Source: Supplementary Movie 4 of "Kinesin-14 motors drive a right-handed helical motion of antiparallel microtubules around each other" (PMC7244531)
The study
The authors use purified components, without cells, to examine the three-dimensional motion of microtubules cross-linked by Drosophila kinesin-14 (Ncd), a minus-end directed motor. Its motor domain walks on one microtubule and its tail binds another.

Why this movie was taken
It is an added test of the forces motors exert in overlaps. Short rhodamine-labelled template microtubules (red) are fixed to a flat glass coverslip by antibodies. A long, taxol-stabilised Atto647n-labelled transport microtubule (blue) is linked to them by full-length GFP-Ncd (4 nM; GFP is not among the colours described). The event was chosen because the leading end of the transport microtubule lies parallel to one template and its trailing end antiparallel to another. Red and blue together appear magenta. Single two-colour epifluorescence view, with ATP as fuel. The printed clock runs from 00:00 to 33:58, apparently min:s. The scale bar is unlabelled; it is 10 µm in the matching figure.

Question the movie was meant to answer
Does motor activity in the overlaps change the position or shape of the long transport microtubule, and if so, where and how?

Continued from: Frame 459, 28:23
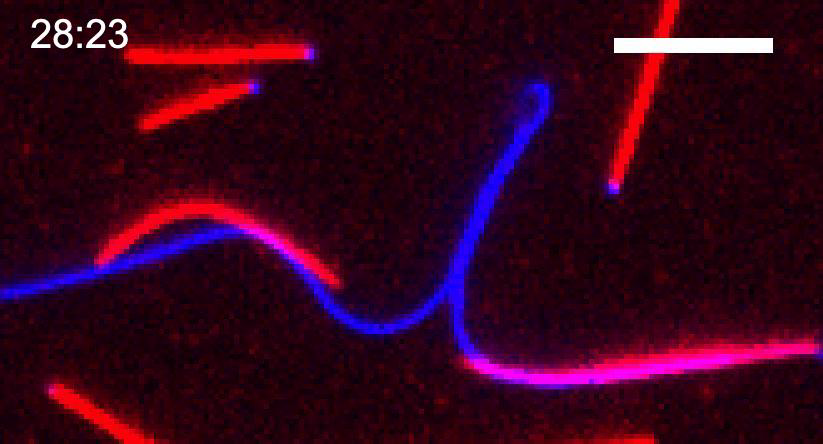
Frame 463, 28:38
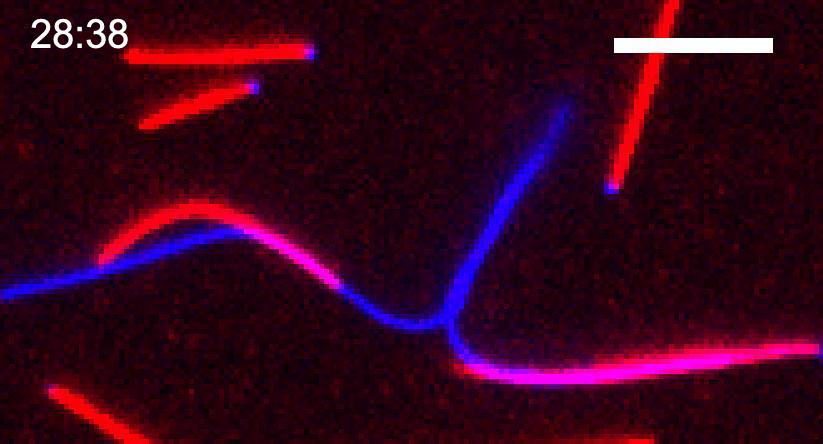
The hairpin is rapidly taking in its own limbs. From about 28:27 the fork moves roughly 2.5 µm toward the long template. The two unpaired limbs each lose roughly 2.5 µm, and the stem gains about as much, reaching about 15 µm. This is over 100 nm/s, far faster than the 20 nm/s feed, so existing filament is being paired rather than new filament supplied. Ncd zippering or release of stored twist could drive it. The limbs now meet at a wide angle, as if crossing, which favours winding slightly, but their order and handedness remain hidden. The outer end blurs as it lifts away from the glass.

The limb drawn into the hairpin also straightens and pulls the arched template's tip with it: between 28:31 and 28:38 the filament shifts by over half a micrometre beside that tip and comes to lie where the template is drawn. With template images shown early, the cross-linked pair most likely swung together as tension in the limb rose. The hold persists, with filament beyond it unmoved.

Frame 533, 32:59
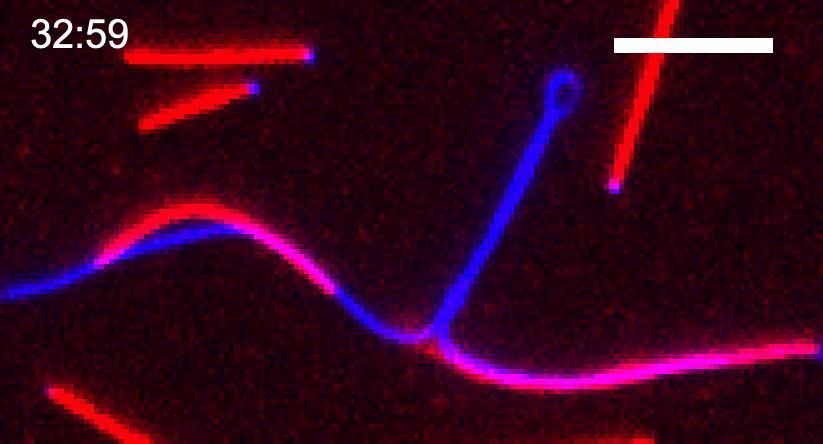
Filament keeps entering the hairpin, which lengthens to about 18 µm, and the transport microtubule now runs off the long template. Its trailing end moves about 5 µm, still roughly 19 nm/s, and passes that template's tip at about 29:30. Contour between the two template tips rises by 3-4 µm to about 56 µm, while length from the arched tip to the trailing end stays near 52 µm, so the far side still holds. The push continues after the end has left the anchored template. The second rhodamine microtubule, which still lies partly on that template and advances at a similar rate, probably carries the transport microtubule forward through their cross-links.

That microtubule's tip reaches the hairpin's base by about 30:48. It then pokes past the fork and creeps on more slowly in this view, probably because it leaves the filament's line and rises off the glass; its rear does not slow in step.

The end loop is still about 2 µm across whenever it appears as a ring, so bending stiffness probably resists further tightening. It alternates between ring and line and once lifts out of focus. Rotation of a wound stem or simple tilting fits, and handedness stays hidden.

The short overlap still holds. Beyond it, the filament bows a few tenths of a micrometre toward the arched template, through further zippering or slight slip.

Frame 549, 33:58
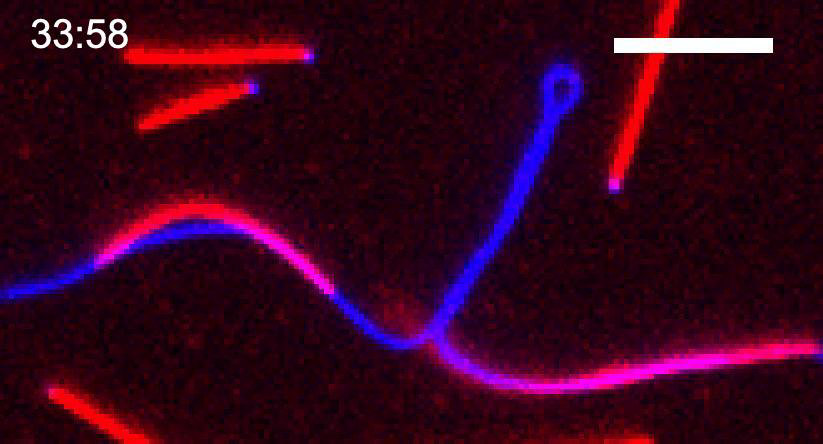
The second rhodamine microtubule is sliding on past the hairpin's base and lifting off the glass. Its faint, blurred tip appears beside the fork at about 33:28 and by 33:58 extends some 2-3 µm past it, off the line of the filament, because the transport microtubule turns into the stem there and this stiff filament does not follow. Its rear still advances along the long template, and the transport microtubule's trailing end moves on by about 1 µm, so motors are still working at the end of the recording. That trailing end is now only some 5-6 µm of contour from the fork.

The hairpin stays closed at roughly 18-19 µm. Its stem bows, partly straightens and bows again, while its end loop remains a ring about 2 µm across. That is mainly flexing of a held pair of limbs; cross-linking and winding remain unresolved.

The short overlap still holds at the arched tip. Beyond its tightly paired part, the filament rises about 0.5 µm toward the template, through further zippering or slight slip. Motor activity has thus left the filament compacted between a driven side, where its end has visibly been moved forward, and a holding side.

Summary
Ncd cross-links a transport microtubule to surface templates and steps toward minus ends. Antiparallel pairs slide, while parallel pairs are statically cross-linked (PMC5992172). From about 01:21 the free stretch between the two overlaps gains contour and buckles, at roughly 20-25 nm/s by 03:28-05:49, while little filament passes the arched template. The buckle leaves the focal plane from 06:38, and by 20:49 it is a full loop, with about 42 µm of filament spanning a 17 µm gap. Around 21-22 min it collapses into a hairpin with closely held limbs and a small end loop. Feeding never stops. From about 18 min the transport microtubule's trailing end is seen travelling along the long template at about 20 nm/s, passing its tip near 29:30. A second rhodamine-labelled microtubule, about 17 µm long, rides along at the same speed, while the long template keeps its place. Feeding and a burst of pairing near 28:30 lengthen the hairpin to about 18 µm. At 33:58 it is still closed, and the arched overlap still holds.

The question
Yes. The trailing part is moved forward by tens of micrometres while the leading part hardly shifts. Filament length from the arched tip to the trailing end stays near 52 µm as that end advances, which shows sliding at one overlap and holding at the other. This agrees with the source's assignment of an antiparallel trailing and a parallel leading overlap, although polarity is not itself visible. Shape changes mainly between the overlaps: gentle bend (00:00), deep buckle (05:49), loop (20:49), then hairpin (26:32, 33:58). Compression alone explains buckling. The full turn and closely held, probably wound limbs suggest that sliding motors also apply torque, twisting the filament axially until it coils on itself, which is how the movie's legend reads it. However, axial rotation and handedness are not visible, the loop spent long periods out of focus, and Ncd could also cross-link the limbs. There is no motor-free control. Apparent separations of template and filament at 05:49 and 28:23 probably arise because template images are shown about 20 s early.

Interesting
1. The sliding speed stays near 20 nm/s for over half an hour, through buckling and coiling, against about 45 nm/s for a short, unhindered transport microtubule in the paper's Movie 2 and 57 ± 33 nm/s elsewhere (PMC5992172). The steady rate is well supported; whether load or bundling sets it is unknown. A long filament without a holding template would test this.

2. The sliding overlap holds more than one pair. A second rhodamine microtubule moves with the transport microtubule, and stepped transport signal suggests extra filaments there too, one of them fixed relative to the template. I am confident of the rhodamine microtubule, less so of the others, because the display saturates. Motors may keep pushing through this carrier after the transport microtubule leaves the template. Speckle labelling would show which filaments move together.

3. The arched overlap grows from nearly a point (00:00) to about 3 µm (05:49) and 6-7 µm (33:58), and the end loop shrinks to about 2 µm without a visible break. Ncd probably zips the filament onto a curved template, so a parallel overlap could strengthen its own hold under load; GFP-Ncd imaging would show whether motors accumulate. The lattice tolerates curvature near a 1 µm radius for minutes, though hidden damage is possible. Washing out ATP or motors would show whether it springs straight.

